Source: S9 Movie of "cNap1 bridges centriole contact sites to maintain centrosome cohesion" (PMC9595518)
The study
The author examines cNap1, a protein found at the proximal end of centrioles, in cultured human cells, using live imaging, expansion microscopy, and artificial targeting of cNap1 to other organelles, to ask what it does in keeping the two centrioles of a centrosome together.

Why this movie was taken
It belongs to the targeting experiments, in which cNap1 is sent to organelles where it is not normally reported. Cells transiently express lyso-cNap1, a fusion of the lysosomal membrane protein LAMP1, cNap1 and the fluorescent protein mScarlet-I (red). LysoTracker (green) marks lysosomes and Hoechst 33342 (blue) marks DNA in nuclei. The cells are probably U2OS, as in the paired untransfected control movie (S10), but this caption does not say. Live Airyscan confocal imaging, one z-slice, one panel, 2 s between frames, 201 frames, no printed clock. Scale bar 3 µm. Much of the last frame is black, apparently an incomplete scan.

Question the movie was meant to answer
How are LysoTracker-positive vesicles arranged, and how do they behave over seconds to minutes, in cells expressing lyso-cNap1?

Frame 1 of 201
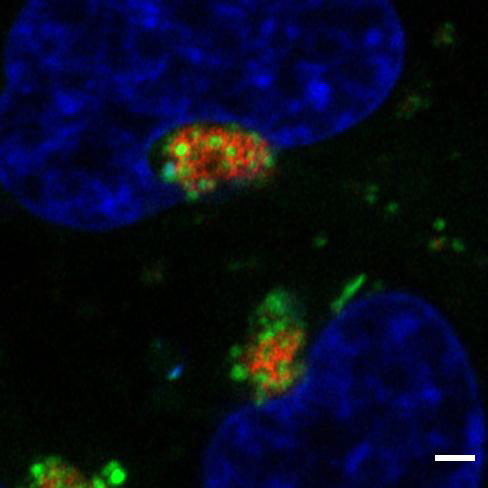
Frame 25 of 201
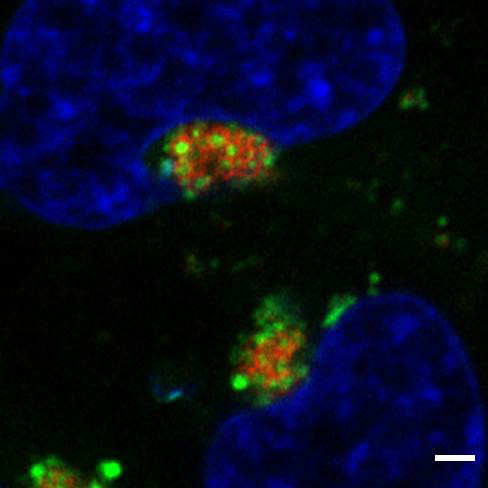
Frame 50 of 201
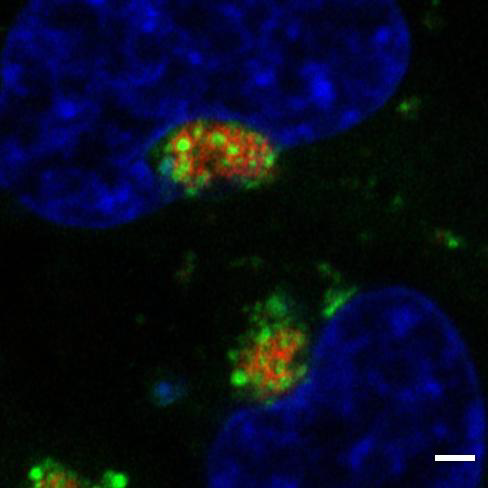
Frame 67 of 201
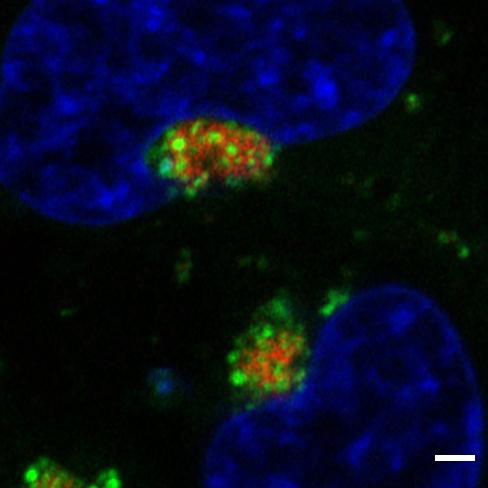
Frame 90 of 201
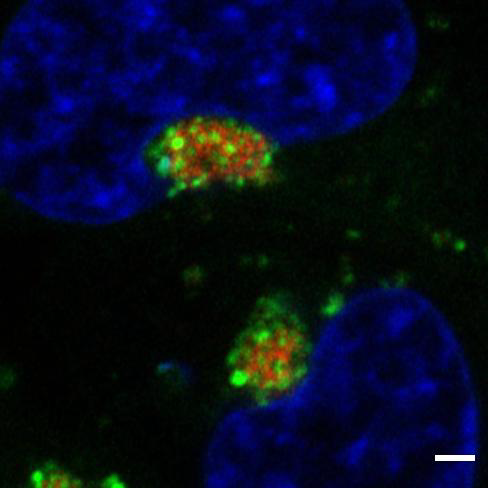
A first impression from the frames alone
Broad lyso-cNap1 patches with little LysoTracker, possibly more than touching membranes. lyso-cNap1 does not only outline lumens: parts of both cores are dominated by it with few resolved acidic lumens. This could be tightly packed membranes below the resolution limit, small or de-acidified lysosomes that no longer take up LysoTracker, or a thick layer of self-associated cNap1 between membranes. cNap1 is a coiled-coil linker protein, so a matrix between organelles is plausible, but the movie cannot show it. If acidity is lost inside clusters, cohesion would also be affecting lysosome function.

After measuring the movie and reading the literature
Red lysosome patches look like tightly packed coats
In two lysosome clusters in one movie, areas where the lysosome-targeted cNap1 looks solid red still carry acid dye, and they look more like crowded coated lysosomes blurred by the microscope than a broad protein mass, although a thin protein layer or a few dye-poor lysosomes cannot be ruled out.

Are the solid-red parts of the two lysosome clusters more than lysosomes wearing a coat: a mass of cNap1, or lysosomes that have lost acid? The tests that would decide (electron or expansion microscopy, a ratiometric pH probe, FRAP) cannot be run on this movie. What follows narrows the choice in two clusters of one movie.

Red-dominated areas exist, but smaller and less empty than the merge suggests. Red rings surround green lumens in both clusters, with stretches where red is high and green lower. Red-rich, green-poor pixels are 5.5-10.6% of the top core, inscribed radius at most 0.30 um, and only 0-3% of the lower core. Resolution is 0.198 um sideways and 0.913 um in depth.

Dye is dim there relative to the lumens, not absent. Green at red peaks is 62-87 levels, against 24-39 for the median isolated vesicle, though neighbouring lumens spill into that figure. No core pixel at three time points has green below 0.2 of red, while two lumen-free bodies in the mito-cNap1 movie average 0.07 and 0.10, with another dye. Core lumens are brighter than rim ones, opposite to what lost acidity predicts, but LysoTracker, still loading, is not a pH meter.

A foam of thin-coated lumens of about 0.6 um with the stated blur gives 4-12% green-poor red area and local correlation -0.36 to -0.46, near the measured 8% and -0.31 (top) and 0% and -0.39 (lower). Gaps filled with protein throughout at 0.2 um or more give 38-50%. The match is imperfect: no single setting fits either cluster on all four measures. Filled gaps of 0.1 um mostly fit worse, but thinner or local layers are untested. Red texture, which first seemed to separate the clusters from a true cNap1 body, overlaps when a second body is measured. A third to a half of the red holes in the top core show no clear green excess, so some dye-poor vesicles are probable.

The paper describes shells and a honeycomb, and Fig 5H shows a like-looking crescent. Its LAMP1-mScarlet-I control, one cell without cNap1, also has many red-orange vesicles, so low dye need not be due to cNap1. Elsewhere, protein-bright droplets proved to be packed vesicles (PMC7801664), while golgins can form membrane-free condensates (PMC7589415).

I favour crowded coated lysosomes (about 70%). Seen: rings, relative green minima, patch sizes. Inferred: packing. Untested: gap filling and pH.

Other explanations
1. Broad cNap1-filled gaps, >=0.2 um throughout the core: about 5%. For: overexpressed cNap1 makes large solid condensates (Fig 3C-E; S3A-F) and smooth red bodies sit in the S11 cell. Against: models predict 38-50% low-green red area versus 0-11%, and 0 core pixels below G/R 0.2. A single small filled pocket (radius <=0.3 um) is not excluded.
2. Thin extra cNap1 layer (about 0.1 um or less), or small pockets: about 12%. For: real local anticorrelation. Against: 0.1 um filled models with uptake spread 0.5-0.8 give 20-33% low-green area and r -0.44 to -0.72, worse than membranes, though spread 0.3 gives 2-14%. Below 0.1 um untested and unresolvable.
3. Some LAMP1-positive vesicles with little dye: likely contributes, about 10% as the main cause. For: 33-53% of red holes in the top core lack a green excess above 1.1. The LAMP1-mScarlet-I control without cNap1 (S3H, 1 cell, three times) has many red-orange puncta, so dye-poor LAMP1 vesicles need not reflect cNap1; judged by eye, scaling unknown.
4. De-acidification by clustering: about 3%, UNTESTED because LysoTracker is not a pH readout here. Against: core blobs 117-155 versus rim 73-108 and isolated vesicles, though size, blur and focus differ. For: core green rose only 9-19% while S10 median vesicle peak rose about 78%; different cell, mask and brightness.
5. Loading, bleaching, display and chroma subsampling: contributory. Dye was added just before imaging and kept in; red blocks show compression.

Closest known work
Nearest, opened: PMC9595518 itself. Same construct, coated shells, honeycomb and a like-looking cluster (Fig 5H). Left over: the measured size and dye level of the red-dominated areas, which are bounds rather than a new phenomenon.
PMC7801664 (opened, passages): synapsin plus synaptophysin in COS7 cells; light-microscope droplets prove by correlative EM to be tightly apposed small vesicles. Same ambiguity, other protein and organelle.
PMC7589415 (opened, passages): overexpressed golgins form membrane-free condensates by FIB-SEM; precedent for the matrix rival, not lysosomes.
PMC8569517 (opened, passages): LAMP1 structures and acidic lysosomes gather at FUS aggregates; no membrane-anchored cNap1.
PMC12143387 (opened, passages): HOPS-locked autophagosome-lysosome clusters; no cNap1.
PMC12864862 and PMC13193097 (abstract only): perinuclear lysosomes more acidic; LAMP1 on vesicles before fusion with acidic lysosomes.

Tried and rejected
Whole-core texture (0.12-0.15 versus 0.034) first looked like a fourfold gap from the S11 body; with equal windows and a second body it overlaps, so texture is no longer used as decisive evidence. Loose-sphere simulations gave the wrong correlation sign; foam replaced them. Fixed-mask correlations over time were confounded by drift. Slower dye rise in the core than in S10 is only a lead. A check and profiles with missing values in a check were discarded. S10 cannot test patches: it has no red label.

